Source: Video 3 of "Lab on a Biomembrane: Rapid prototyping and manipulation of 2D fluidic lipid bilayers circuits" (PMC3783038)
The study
The authors use a multifunctional pipette, which confines a small flow of solution at its tip and switches between up to four solutions, to deposit, erase and chemically modify supported phospholipid films on a surface. There are no cells.

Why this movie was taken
It accompanies figure 4, a multistep functionalization test. A 100 µm lane of POPC with 1% biotin-lipid is written from vesicles, one half with a fluorescent lipid label and the other half without. Labelled goat anti-biotin antibody (primary) is applied across the central part of the lane; after a wait, differently labelled donkey anti-goat antibody (secondary) is applied over the same area. The three labels are imaged by confocal microscopy in separate channels, false-coloured. In figure 4 lipid is green, primary red and secondary orange in the profiles; the movie's colours and panel layout are not stated and may differ. The film is time-lapsed; no frame interval is given. The scale bars in figure 4 are 100 µm. The first and last frames are title cards.

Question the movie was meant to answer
Where are the labelled lipid and each antibody on the lane, and how do their distributions change over time as the antibodies are applied?

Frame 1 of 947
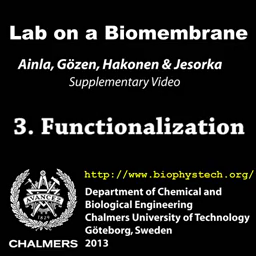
The system is a cell-free membrane: a supported film of the phospholipid POPC, written as a 100 µm lane from vesicles that adhere to the surface, rupture and merge. In fluid films of this kind lipids diffuse sideways, so a labelled half and an unlabelled half in the same continuous lane should gradually mix, blurring the boundary between them. About one lipid in a hundred carries biotin, which gives the membrane a docking site for protein. Goat anti-biotin antibody should bind these headgroups, and its two arms may bridge two biotin-lipids; donkey anti-goat antibody should then recognise the goat antibody, building a second protein layer on the first. Bound antibody can drift with its lipid anchors, though probably more slowly than free lipid, particularly if the secondary crosslinks several primaries.

The experiment therefore asks whether each antibody binds only where the pipette delivers it and only where its target is present, and whether lipid and protein then stay put or spread along the lane. The membrane's starting state cannot yet be judged, because this opening frame is a title card naming the functionalization test; neither lipid nor antibody is visible, so deposition, binding and diffusion all remain to be shown.

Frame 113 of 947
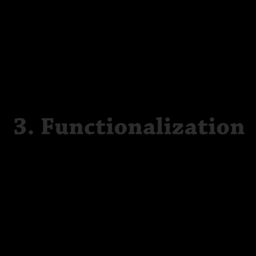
The membrane itself has not yet come into view: only the title card has faded over this interval, so neither the lipid lane nor any antibody can be judged. The darkness is an editing transition, and it does not report bare surface, absent lipid or a zero-fluorescence baseline.

The first membrane images will matter most for their starting state. If the labelled and unlabelled halves are one continuous fluid film, the lipid label should already grade across their junction by an amount that depends on how long ago the lane was written; a sharp, lasting step would instead suggest a gap or an immobile film. The unlabelled half should still carry biotin, so primary antibody binding there would show that docking depends on biotin-lipid and not on the fluorescent lipid. None of this has been shown yet.

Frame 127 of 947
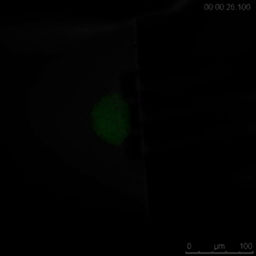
The pipette is delivering what is probably the fluorescently labelled POPC–biotin vesicles to the surface, so the experiment opens with membrane being written. The signal is a compact patch about 60 by 80 µm, directly in front of the tip's openings, on a clock reading 26 s. Its edge is sharp on all sides, as expected if the outflow is drawn back into neighbouring channels before the vesicles can disperse. Vesicles should adhere, rupture and merge only within this wetted zone, whose width would then set the lane's width.

Some of the fluorescence may come from vesicles still suspended in the flow, so the patch does not yet prove a continuous bilayer; a film left behind as the tip moves on would. No antibody signal is evident on the patch, though the scene is still fading in, so absolute brightness means little. I had expected a finished lane with a junction, but the film seems to begin earlier, during deposition.

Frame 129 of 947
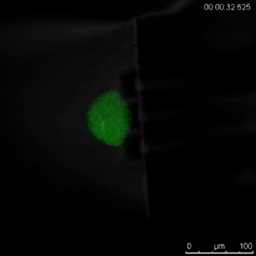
The pipette is probably already writing the labelled film. Over 6.5 s the tip and the patch's near edge hold still, while the rounded far edge moves about 4–5 µm away from the openings, lengthening the patch from roughly 55 to 60 µm with little change in width. One-sided growth near 0.7 µm/s fits a surface sliding under a fixed wetted zone with vesicles fusing behind it. The step is small and the scene is still fading in, so brightness says nothing about how much lipid has landed. No vesicle plume escapes, so outflow and recapture appear balanced.

The other new feature is a short, brighter streak, roughly 10–20 µm long, inside the patch. It is probably a lipid aggregate or large vesicle smeared by flow during the scan, or one newly stuck to the surface; if it is gone in later scans, the first is likelier. No film trails free of the wetted zone yet, so how much of this lipid has fused into membrane remains unknown. A faint signal in another channel at the tip edge may be antibody waiting in the pipette or reflection, but none shows on the lipid.

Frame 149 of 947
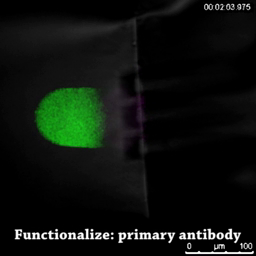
The labelled vesicles have fused into a surface-held film, and the pipette has since stopped supplying them while the surface keeps sliding under the tip. Until about 1:18 the fluorescent lane grows from the openings to roughly 100 µm long and 90 µm wide. It then moves away from the tip as a unit at about 0.8 µm/s, which shows that the lipid is attached to the surface and no longer a pool of suspended vesicles. The streak did not persist, which favours transient flowing debris.

Only the edge facing the tip is blurred, over some 15–20 µm, while the outer edges stay sharp. The blur is there as soon as the labelled supply stops and does not widen over the next 45 s. Lipid diffusion alone would only widen it, so residual labelled vesicles washing out during the solution change probably set it. Unlabelled POPC–biotin is probably being written onto this edge, but it cannot be seen.

By 2:04 the caption announces primary antibody, but its delivery is not yet shown: the faint second-channel haze over the openings and the gap is a blend of neighbouring scans in the video and does not report antibody arriving.

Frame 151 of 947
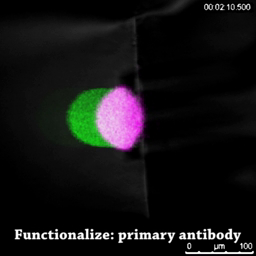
The pipette has switched to primary antibody, and the goat anti-biotin is now bathing the junction between the labelled and unlabelled film. Within 6.5 s the lane has been brought about 45 µm back toward the tip (the faint ghost at its old position is a blend of frames), and an intense, sharply bounded pool about 70 by 95 µm has appeared. Recapture of the outflow keeps the far end of the labelled film free of antibody.

The labelled film outside the pool keeps its outline, so the flow has not visibly stripped it. Beneath the pool the lipid label cannot be read: the lipid channel brightens across the whole pool, even close to the openings where the labelled film should be giving out, so concentrated antibody probably leaks into that channel. Antibody also covers the region beyond the junction, where unlabelled POPC–biotin was probably written.

Binding is likely beginning, but the pool's shape is set by flow and most of this signal may still be dissolved antibody. Only signal left on the lane after delivery stops would show docking on biotin.

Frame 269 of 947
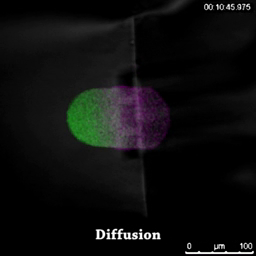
The primary antibody has docked on the film and is now spreading with its lipid anchors. The intense pool is gone by 2:17, one scan after it appeared, leaving a dimmer signal on the lane, so much of the pool was dissolved antibody and the remainder is bound, presumably to biotin-lipid.

That bound antibody moves both ways along the lane. It advances about 40 µm beyond the delivery zone, under the tip, and by about 6:25 it outlines a rounded far end of a lane some 150 µm long; it also moves steadily into the labelled half, thinning out toward its far end. The delivery zone dims as its surroundings brighten. Spreading that stops at the lane's outline points to two-dimensional diffusion, near 1 µm²/s, and confirms the unlabelled half inferred earlier. A thin antibody rim just outside the lane edges stays put, probably protein adsorbed to bare surface.

Meanwhile the lipid junction broadens and label reaches into the unlabelled half, showing that the halves form one continuous fluid film. Lipid label spreads at about 1–1.5 µm²/s, so the primary travels almost as freely as the lipid that carries it. The labelled half also dims, through mixing and perhaps bleaching.

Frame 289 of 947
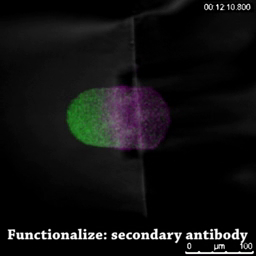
The film is close to unchanged over these 85 s. With diffusion near 1 µm²/s, a gradient already relaxing for about eight minutes should broaden by only a few more micrometres. The lane keeps its roughly 150 µm length and rounded ends, so lipid and bound primary antibody stay confined to the membrane, and the lipid label still grades across the junction, a little dimmer in the labelled half.

The primary is still not uniform: it remains densest across the delivery zone and thins toward both ends, as expected if it has not had time to even out over a 150 µm lane.

By 12:10 the caption announces secondary antibody, and the antibody signal between the tip edge and the labelled half looks somewhat stronger. This is a blend of neighbouring scans in the video, like the haze at 2:04, so it shows neither delivery nor binding of the secondary.

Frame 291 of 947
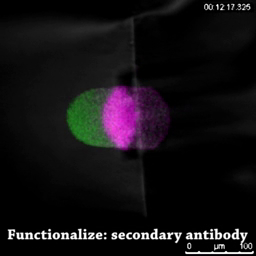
The pipette is now delivering the second protein, and the donkey anti-goat antibody is bathing the middle of the lane. Within 6.5 s an intense pool about 50 by 90 µm fills the space between the tip edge and the labelled half. Primary antibody diffusing near 1 µm²/s would move only about 5 µm in that time, so the pool must be new material. Its bowed, sharp front again marks where outflow is recaptured; most of the labelled half and the lane end under the tip lie outside it.

The lane keeps its outline and position, so the flow has not visibly stripped the film. Lipid label still grades beneath the pool but drops there by about a fifth, against a few percent in the labelled half outside. The primary pool brightened the lipid channel, so this drop is new; energy transfer to the secondary's dye, some displacement of labelled lipid or the way channels are merged could explain it.

Secondary is probably already docking on goat antibody, but both antibodies look alike in this display and most signal may be dissolved. Signal remaining after washout would show binding; slower spreading than the primary's would suggest crosslinking.

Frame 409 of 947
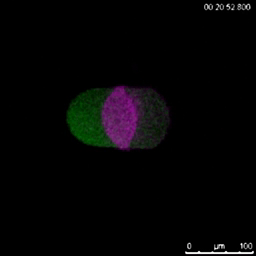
The secondary antibody has docked and locked its protein layer in place, while the lipid beneath stays fluid. By 12:30, one scan later, the bright pool has dropped to a dimmer, lens-shaped patch, so much of the pool was dissolved antibody and the remainder is bound; the transmitted view of the pipette fades out over the next minute. For the remaining eight minutes the patch keeps its roughly 50 by 90 µm outline, and its borders stay about 8 µm wide. Free spreading near 1 µm²/s would have blurred these by about 30 µm, so this layer moves at least tens of times more slowly than the primary did alone. Divalent secondary probably crosslinks several goat antibodies into a multiply anchored network; sticking to the support could contribute.

Lipid label in the originally unlabelled end rises by some 40% up to about 18 min while the labelled half dims, which bleaching cannot do, so lipids still pass beneath the patch. The patch itself shows as a lens of weaker lipid label.

The mobile primary outside the patch loses signal slowly, and the patch does not brighten in return, so there is no sign that it is capturing this antibody. A drop of about a tenth near 19 min affects the patch and its surroundings within a scan or two and is more likely a display or detector change than release.

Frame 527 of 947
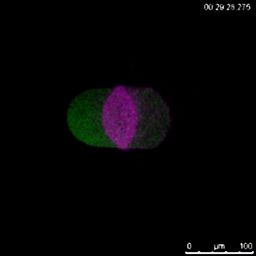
The secondary-crosslinked layer stays locked in place, and exchange of lipid beneath it is no longer detectable. From 20:53 to 29:28 the lens-shaped patch keeps its outline to within about a micrometre. Counting from the clearing of the pool, borders this sharp after almost 17 minutes put its mobility at roughly 0.005 µm²/s or less, some two hundred times below my estimate for primary alone. That fits a multiply anchored antibody network, though adhesion to the support is not excluded.

The lipid label dims gradually by about a tenth in both the labelled half and the originally unlabelled end, which holds at about half the labelled half's signal throughout. Mixing would conserve total label and even out the ends, so this loss is mainly bleaching. Either lipid exchange has become slow, or some of the remaining difference is held by label that does not move or by uneven imaging.

Faint antibody persists just outside the patch on the unlabelled side and does not thin out. A strongly capturing network should deplete its surroundings, so this antibody may be primary out of its reach, or small, slow complexes.

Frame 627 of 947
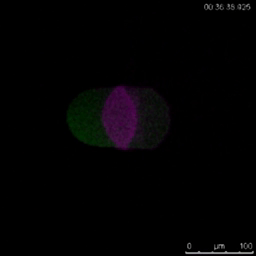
The membrane and its antibody layers have settled into a nearly static pattern, with no resolvable change in distribution over these seven minutes. The secondary-crosslinked patch keeps its lens shape and sharp borders, now about 24 minutes after the pool cleared, so its mobility limit tightens only slightly, to perhaps 0.003 µm²/s. The late drop in brightness is a video fade, since the clock and scale bar dim with it, and does not report antibody release or lipid loss.

The labelled half still has about twice the lipid signal of the other end, as it did at 19 min. Unobstructed mixing at 1 µm²/s should have cut the difference by roughly a third since then, before any bleaching; the small fall seen could be bleaching alone. Hindrance under the patch could slow exchange. However, the labelled half has also kept an unevenness across its width since it was written, which a fluid film should have erased in some 12 minutes. Part of the label may therefore be immobile, for example in adhered vesicles, or the imaging may be uneven; either would leave a lasting difference without any barrier. Faint antibody also persists on the unlabelled side, again giving no sign that the network is depleting it.

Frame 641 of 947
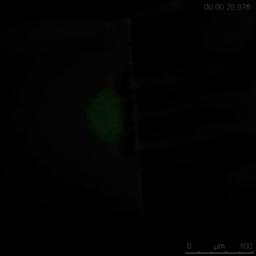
A second lane is being started, and the pipette is again delivering labelled POPC–biotin vesicles to bare surface. The clock has gone from 36:38 back to 26 s, but several details show a separate run: the clock reads 26.08 s where the first read 26.10 s, and the tip and patch sit about 8 µm from their places in the first run. The missing lane and antibody patch therefore say nothing about erasure, detachment or loss of binding.

The lipid pool again measures about 55–60 by 80 µm against the tip openings, closely matching the first run at the same time, so confinement of the outflow is reproducible.

The scene is still fading in, so its brightness cannot be compared with the first run. A different antibody sequence here could help with what the first left open: whether the secondary is what makes the antibody layer immobile. Only lipid label is clear so far.

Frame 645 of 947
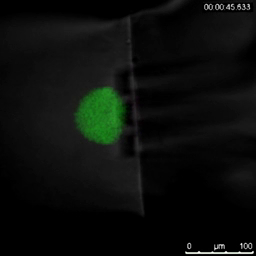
The labelled POPC–biotin film of the second lane is being written. As the clock goes from 26 to 46 s, the tip and the film's near edge hold still while the rounded far edge moves about 13–15 µm away from the openings. The patch lengthens from about 55 to 70 µm but widens only from about 76 to 82 µm. Stronger outflow should widen the pool too, so this one-sided growth fits a surface sliding under a fixed wetted zone, with fresh vesicles fusing behind it. The average rate, near 0.7 µm/s, is close to the 0.8 µm/s of the moving lane in the first run.

Some apparent growth may come from the fade-in, but the last 8–9 µm, gained over 13 s, is harder to dismiss. The bright streak seen at this stage in the first run is absent here, as expected for chance debris. A slightly brighter band nearest the openings may be suspended vesicles over the film. No antibody appears on the film.

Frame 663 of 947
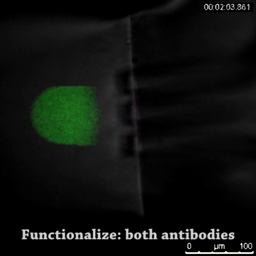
The pipette finishes the labelled half of the lane, then stops supplying fluorescent lipid while the surface keeps sliding. Until about 1:12 the film's near edge stays at the openings as its far edge advances; afterwards the whole film moves away, ending about 100 µm long and 89 µm wide. The far edge averages about 0.8 µm/s, matching the first run.

At 1:38 a dim, convex fringe borders the openings, but by 2:04 it has become a slightly narrower, straighter edge. Diffusion alone would only broaden it, so as in the first run residual labelled vesicles washing out during the switch probably explain much of the blur.

The oldest film, farthest from the tip, is dimmest, where mixing with unlabelled lipid could hardly reach yet; bleaching or thinner early deposition could explain it. Unlabelled POPC–biotin is probably filling the gap behind the film, unseen. The caption promises both antibodies, but none is evident on the film or in the gap; a trace of haze there at 2:04 is again a blend of neighbouring scans.

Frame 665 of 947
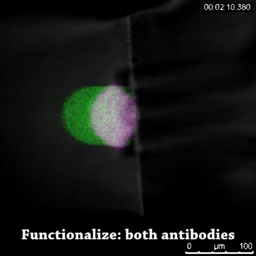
The pipette has switched to antibody, and antibody now floods the junction of the labelled film and the region beyond it, as the primary did at this clock time in the first run. In 6.5 s the lane has been carried about 47 µm back toward the tip and a pool roughly 75 by 95 µm has appeared. Its size and place match the first run's primary pool, so goat anti-biotin is probably in it; the caption says both antibodies, but this scan cannot show whether they come together or in turn.

The labelled half outside the pool keeps its outline, so the film stays attached. The lipid channel is again brighter throughout the pool than in the labelled film beside it, so concentrated antibody probably leaks into that channel and the junction cannot be placed beneath it. Antibody signal continues to the tip, over what is probably unlabelled POPC–biotin.

The pool's pointed sides reach several micrometres past the lane edges, wetting bare surface, which supports my earlier reading of the lasting rim as adsorbed protein. Most of this signal may still be dissolved antibody.

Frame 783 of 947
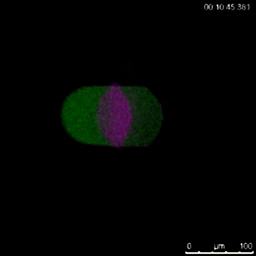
The antibodies arrive in two steps about 20 s apart, and after the second the protein layer is locked while lipid passes beneath it. The first pool has cleared by 2:17, leaving a dimmer, soft-edged signal on the lane. At 2:30 antibody brightens again by about a third, now as a narrower, sharp lens about 50 by 90 µm. Bound primary could not brighten or sharpen by itself, so this is a second delivery, probably the donkey anti-goat secondary; its lens matches the one the secondary made in the first run.

From then to 10:45 the lens keeps its place and sharp borders, limiting mobility to roughly 0.01 µm²/s. In the first run primary alone spread for ten minutes at about 1 µm²/s; here it had only 20 s before the secondary and was held. That supports crosslinking, although adhesion to the support may add to it, as the lens tips on bare surface suggest. A faint antibody signal creeps out beside the lens until about 5 min, suggesting a small mobile fraction.

Lipid label meanwhile enters the originally unlabelled end, outlining its rounded rim by about 8 minutes, so the film is continuous and lipid crosses beneath the lens. From about 5 minutes lipid label is weaker inside the lens than on either side.

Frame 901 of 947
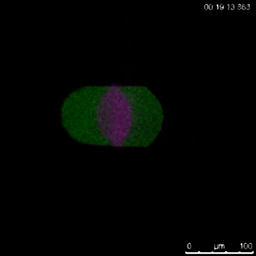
The labelled lipid keeps flowing through the film while the antibody lens holds still. Between 10:45 and 19:13 the originally unlabelled end gains lipid label as the labelled half dims, leaving them nearly even. Bleaching cannot brighten the far end, so this is good evidence that lipids pass beneath the lens. The difference between the ends falls about tenfold in eight minutes. Spreading across the whole run fits lipid diffusion of about 4 µm²/s, faster than the 1–1.5 µm²/s in the first run but within the 1–5 µm²/s usual for supported bilayers (PMC4704007). An antibody lens therefore need not block lipid exchange.

The lens keeps its size and sharp borders and only dims by about 15%, through bleaching or slow unbinding, while faint antibody lingers beside it on the far side.

No new pool and no brighter lens appears around 12 min, when the first run received its secondary; the antibody signal declines smoothly throughout. This agrees with both antibodies having been applied in quick succession at the start.

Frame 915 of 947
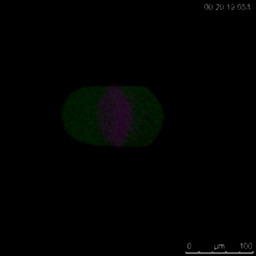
The membrane and its antibody layer show no resolvable change over this last minute. The drop in brightness at the end is a video fade, since the clock and scale bar dim with it, and it does not report antibody release or lipid loss. At a few µm²/s, the small remaining lipid difference between the ends should shrink by only about a tenth in 66 s, less than the scan-to-scan noise.

The antibody lens keeps its sharp borders nearly 18 minutes after the second pool was applied, limiting its mobility to about 0.005 µm²/s, several hundred times below the lipid's. This suggests many anchors or adhesion to the support, but the movie cannot separate these.

Lipid label is about a third weaker within the lens than on either side, and weakest where antibody is densest. Mixing alone would leave a level or steadily falling profile, so quenching or energy transfer to the antibody dyes, or some exclusion of labelled lipid, may contribute, or merely the way the channels are merged.

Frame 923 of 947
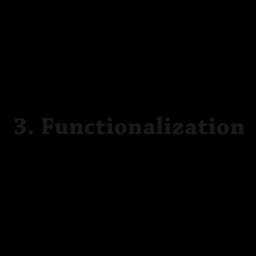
The membrane has left view, so this interval adds nothing about lipid or antibody: the lane fades with its clock stopped at 20:19, and the closing title card follows. The blackness does not mean that the film detached or the antibody came off.

The last images leave a lane in which lipid and protein behave very differently. Lipid label has spread into the originally unlabelled end, so the halves form one fluid film that stops at its own edges. Antibody stays as a sharp lens across the middle, where the pipette delivered it.

In the first run, antibody spread after the primary step, but the patch left by the secondary step did not. That order fits crosslinking of goat antibodies by the secondary, with adhesion to the support still possible. The movie never clearly separates the two antibodies, so whether both occupy exactly the same area remains unresolved here.

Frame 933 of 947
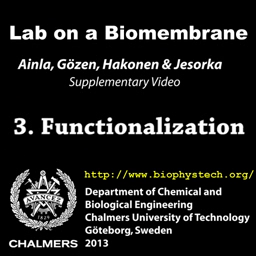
The membrane is no longer being imaged: the closing credits come up over this interval, so neither lipid nor antibody can be followed, and nothing here changes the reading of either run.

Taken together, the runs support a fluid lipid film carrying a nearly immobile antibody patch, but what holds that patch is still inferred. Crosslinking of goat antibodies by the secondary is the likelier cause: in the first run primary alone spread along the lane for ten minutes before the second delivery and the patch left afterward did not, and in the second run a lens was fixed as soon as a second delivery followed the first by some 20 s. Secondary without primary would show how much protein simply sticks to the film or support, and monovalent secondary would test crosslinking directly. The movie shows neither control. My view that the second pool of the second run was the secondary rests on its caption, timing and lens shape, not on separately resolved antibody signals.

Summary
The system is a cell-free, surface-held POPC film in which lipid stays mobile while bound antibody can become fixed. Two separate runs are shown. In the first, vesicles fuse into a labelled film about 100 µm long by 1:18, and an apparently unlabelled extension, inferred from later spreading, continues the lane. Primary antibody floods the junction at 2:10. By 2:17 the bright pool has cleared, and what remains, presumably on biotin-lipid, spreads at about 1 µm²/s, nearly as fast as the lipid, until by about 6:25 it outlines a continuous lane some 150 µm long. Secondary antibody arrives at 12:17. By 12:30 it leaves a lens-shaped patch with sharp borders that persists beyond 36 min, probably because the secondary crosslinks several lipid-anchored primaries.

In the second run, captioned "both antibodies", a first pool at 2:10 is followed about 20 s later by a second, narrower one, probably primary then secondary. They leave a similar lens, which holds still until 20:19. Meanwhile lipid label enters the unlabelled end and nearly evens out by 19:13, so lipids pass beneath the fixed protein.

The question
The movie answers this partly. Labelled lipid starts in one half, grades across the junction and enters the other half, most clearly in the second run (frames 709–901). Antibody is first confined to the delivery zone (frames 151, 291, 665, 669). After the primary step it spreads along the lane in both directions (frames 153–269); after the secondary step a sharp central lens remains (frames 293–627), as it does in the second run (frames 671–915). Primary and secondary look alike here, so neither their separate distributions nor their exact overlap can be established. Dissolved primary also appears to leak into the lipid channel, so lipid under the first pools cannot be read. Washout shows that antibody is retained, but without a biotin-free or secondary-only control it does not prove specificity.

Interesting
First, the antibody stops spreading after the secondary step, with mobility falling at least a hundredfold from about 1 µm²/s. In the second run, where the second delivery followed within about 20 s, the antibody was held before it could spread. A crosslinked, multiply anchored network is likely; adhesion to the support is an alternative. I am fairly sure of the arrest, less of the cause. Photobleaching recovery with primary alone, monovalent Fab secondary and intact secondary would test it.

Second, lipid label nearly evens out by 19 min in the second run, at about 4 µm²/s, but in the first the ends keep a roughly twofold difference from 19 to 36 min, which free diffusion at the 1–1.5 µm²/s seen before the secondary should have reduced. The first lane's labelled half also stays uneven across its width throughout. This could mean an immobile part of the label, hindrance under the patch, or uneven imaging. Confidence is low; replicate lanes with fixed settings and lipid photobleaching recovery inside and outside the patch would help.

Third, lipid label is weaker inside the lens in both runs: it drops by about a fifth as the secondary arrives in the first, and is about a third below either side at the end of the second. Energy transfer to antibody dyes, exclusion of labelled lipid or channel merging could explain this. I am fairly sure of the dip but not of its cause; unlabelled antibodies, acceptor bleaching and separate channels would distinguish these.

